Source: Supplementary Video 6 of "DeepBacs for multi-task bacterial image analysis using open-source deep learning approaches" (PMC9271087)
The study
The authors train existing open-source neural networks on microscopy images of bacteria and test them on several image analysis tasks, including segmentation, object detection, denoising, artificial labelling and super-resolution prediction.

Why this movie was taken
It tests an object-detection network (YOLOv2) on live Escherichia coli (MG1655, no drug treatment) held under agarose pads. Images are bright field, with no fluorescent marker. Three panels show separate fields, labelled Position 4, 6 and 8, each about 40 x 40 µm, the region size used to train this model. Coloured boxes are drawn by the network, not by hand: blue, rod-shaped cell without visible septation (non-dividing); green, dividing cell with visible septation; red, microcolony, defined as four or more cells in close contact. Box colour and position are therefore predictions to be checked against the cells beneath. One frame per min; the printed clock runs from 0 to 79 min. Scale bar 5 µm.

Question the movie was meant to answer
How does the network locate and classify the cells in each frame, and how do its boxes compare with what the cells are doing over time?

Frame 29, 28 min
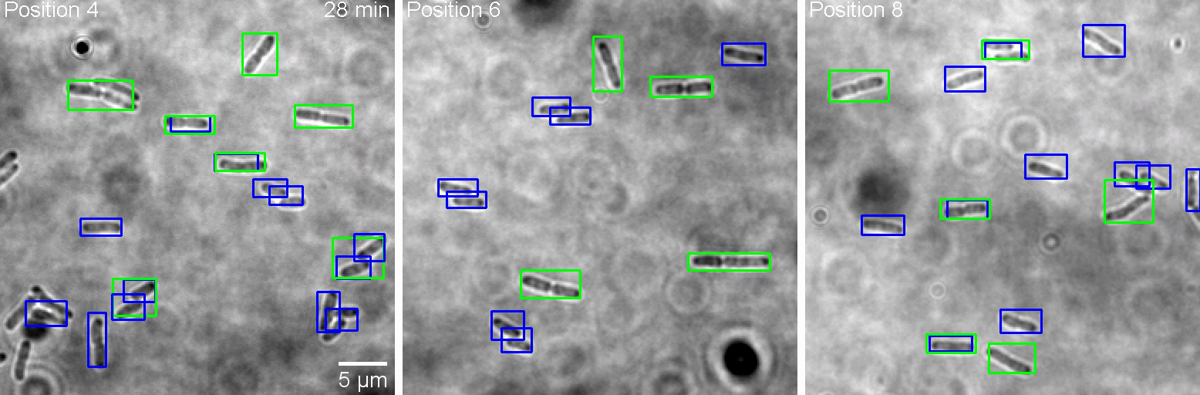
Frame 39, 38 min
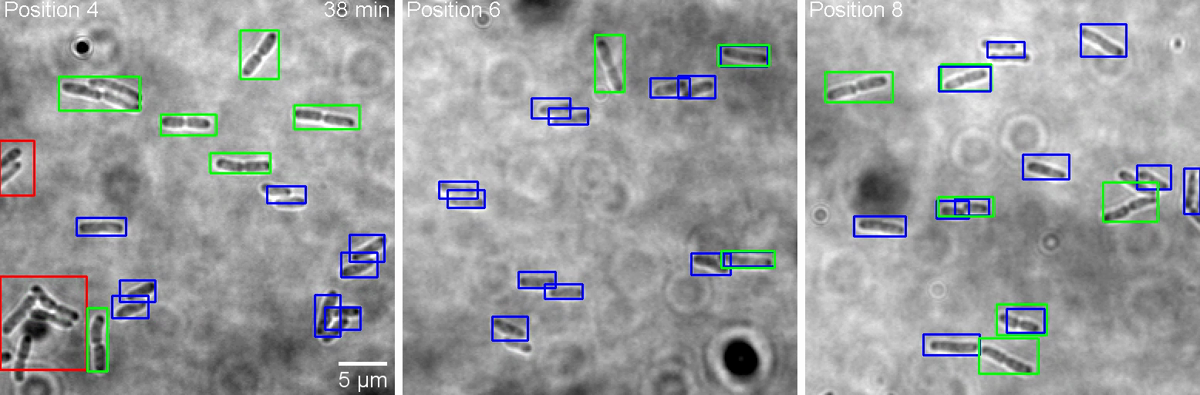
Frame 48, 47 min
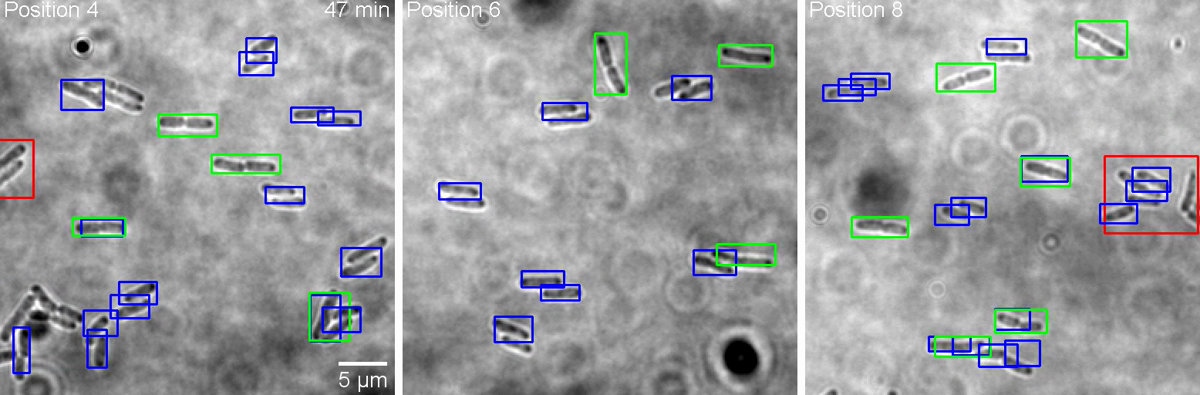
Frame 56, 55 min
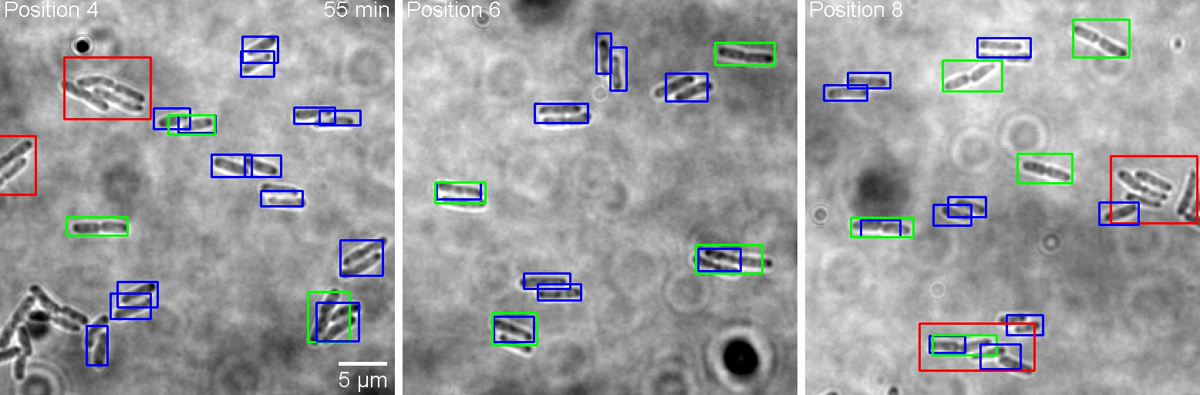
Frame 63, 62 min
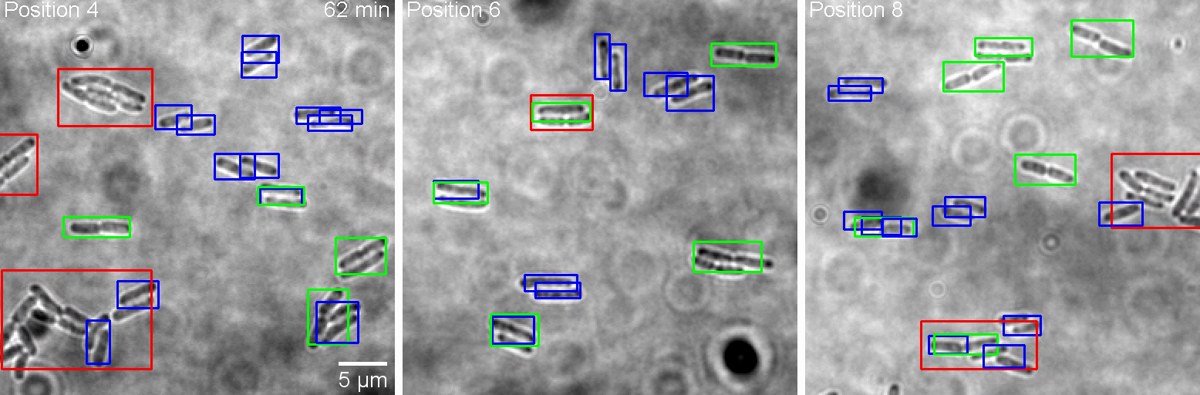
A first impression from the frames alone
A long-held waist gives way suddenly, while other cells bend apart gradually. Several rods stay straight or only bent for many minutes with a deep waist, then step or swing apart within one 1-min interval. Others bend and offset over several minutes. Two modes within one strain and pad suggest that release depends on stored mechanical load as well as septal hydrolysis: elongation against the pad could compress the pair until the weakened link buckles or snaps. Rapid daughter repositioning is known in bacteria, so the interest lies in the coexistence of modes and in the holding time before release.

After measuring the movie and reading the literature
Sister bacteria sometimes jump side by side abruptly
When E. coli divide under an agarose pad, most measured sister pairs slide past each other over about ten minutes, but 7 of 37 made at least 40% of the sideways move in a single minute; the speeds form a broad range and not two proven types, and rapid repositioning of sisters is already published.

What the evidence does not support comes first. The proposed two modes of separation are not established, no cause was tested, and one of the five cited events is gradual.

A rod of E. coli dividing under agarose usually ends as two sisters side by side. After masking the detector boxes I fitted two capsules to hand-picked pairs and followed angle, offset and gap, and measured local image change without tracking.

Abrupt moves are real. Four of five cited events show them. The Position 6 upright rod keeps a visible waist, creeps sideways by about 0.3 µm over five minutes, then between frames 53 and 54 passes from end-to-end to overlapping. The Position 4 upright rod, V-pair and Position 8 diagonal also jump, the last two resting on image change. The Position 4 right-hand diagonal slides over about ten minutes. Panel shifts were at most 0.5 px, and most other pairs were still at those moments, though only one could be checked at 53-54.

Across movies, 7 of 37 usable pairs made at least 40% of the sideways move in one minute: 4 of 21 here, 1 of 5 in Video 10, 2 of 11 in Video 3. Video 5 repeats the same acquisition. All seven had already slipped 0.1-0.5 µm, and only one completed 10-90% within two minutes, so 'held, then released' overstates it.

Step size runs continuously from 8 to 64%. A one-group model fits better and dip tests do not reject a single peak; image change leans weakly to two groups. Length, kink and prior slip do not predict the step.

Outer poles came closer in 8 of 8 fast steps, by 0.2-1.3 µm, but one of four gradual controls shortened by 0.4 µm. I infer, without a direct test, buckling of a growing pair resisted by pad or polar adhesion. Variable septal cutting remains a rival.

The source paper uses the movie to test a detector; Fig. 3 and the passages read do not describe separation. The nearest paper opened, Duvernoy and colleagues, already reports buckling with rapid reciprocal repositioning of E. coli daughters (PMC5856753). Su and colleagues report side-by-side sliding on agar in 79 of 83 cases (PMC2818839). Zhou and colleagues saw no fast mechanical separation in surveyed Proteobacteria (PMC4999543), so septal fracture should not be assumed. What is left as new is the measured spread of steps in these 37 pairs and a tentative pole shortening.

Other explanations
1. Variation in when septal cutting finishes (enzymatic), with sliding merely following: about 0.25. For: the link must weaken first. Against: it alone does not move outer poles inward. Untested: no marker, 1-min frames.
2. Local triggers (neighbour contact, debris, small disturbance): about 0.1 as the main cause. For: P8e touches a cell row, and the V-pair and its neighbouring diagonal moved in the same interval (z 58 and 6.6). Against: P6d and the Video 10 pairs stand apart from other cells.
3. Stage, focus, splice or overlay artefact: about 0.02. Against: panel shifts at most 0.5 px, most other pairs quiet (at 53-54 only one could be checked), and cell outlines themselves move. Video 10 has no boxes, though it carries a predicted-membrane overlay.
Separate question, two discrete modes instead of a range: about 0.15. For: D leans to two groups (BIC difference 1.6-4.0). Against: step fraction favours one group and no dip test rejects unimodality. Samples of 21-37 cannot exclude it.

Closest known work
Nearest: PMC5856753 (Duvernoy 2018; opened). E. coli sisters, adhering more at old poles, elongate toward each other, which 'favors buckling instability that triggers rapid reciprocal repositioning of the two daughter bacteria'; its size correlates with the mother's adhesion asymmetry. Same event and same load-based explanation. Differs: the passages I read give no per-pair spread of speeds; its Supplementary Fig. 4d-e and Movie 5, which may, were not seen.
PMC2818839 (Su 2010; opened): sisters slide side by side on agar in 79 of 83 wild-type cases, dependent on substrate and on Lpp. Same end state; no speeds in the passages read.
PMC4999543 (Zhou 2016; opened): millisecond mechanical separation in Actinobacteria and some Firmicutes, none seen in the Proteobacteria surveyed; states from earlier work that E. coli separates gradually. Differs: here repositioning is seen, not septal fracture.
PMC4208374 (Grant 2014; listing only): mechanical forces in E. coli microcolonies under agarose.
Left as new: only a per-pair spread of step sizes at 1-min resolution, and outer-pole shortening in 8 of 8 fast steps (with 1 of 4 controls showing a similar small amount).

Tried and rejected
Two discrete modes: tested by mixture BIC and dip on two measures, not established. Longer or straighter pairs snapping more: no correlation. Stage jump or splice: rejected. The P4 right-hand diagonal as abrupt: rejected.
Not testable or not done: holding time (waist depth was not measured), motion faster than 1 min, septal state, pad stiffness, mutants.
Weak measurements: fits failed for P8a and P8d and P8e was left out; P4h, P6g, P8f and P8h reach only about 0.68-0.74 correlation at worst, and P4h, P6g and P8h jump backwards by 2-3 px at times. P4b has a late D peak (0.072) where its axial fit fails. Pairs were chosen by hand and crowded ones omitted, so the fractions are not population rates. Z-scores use each pair's own baseline.

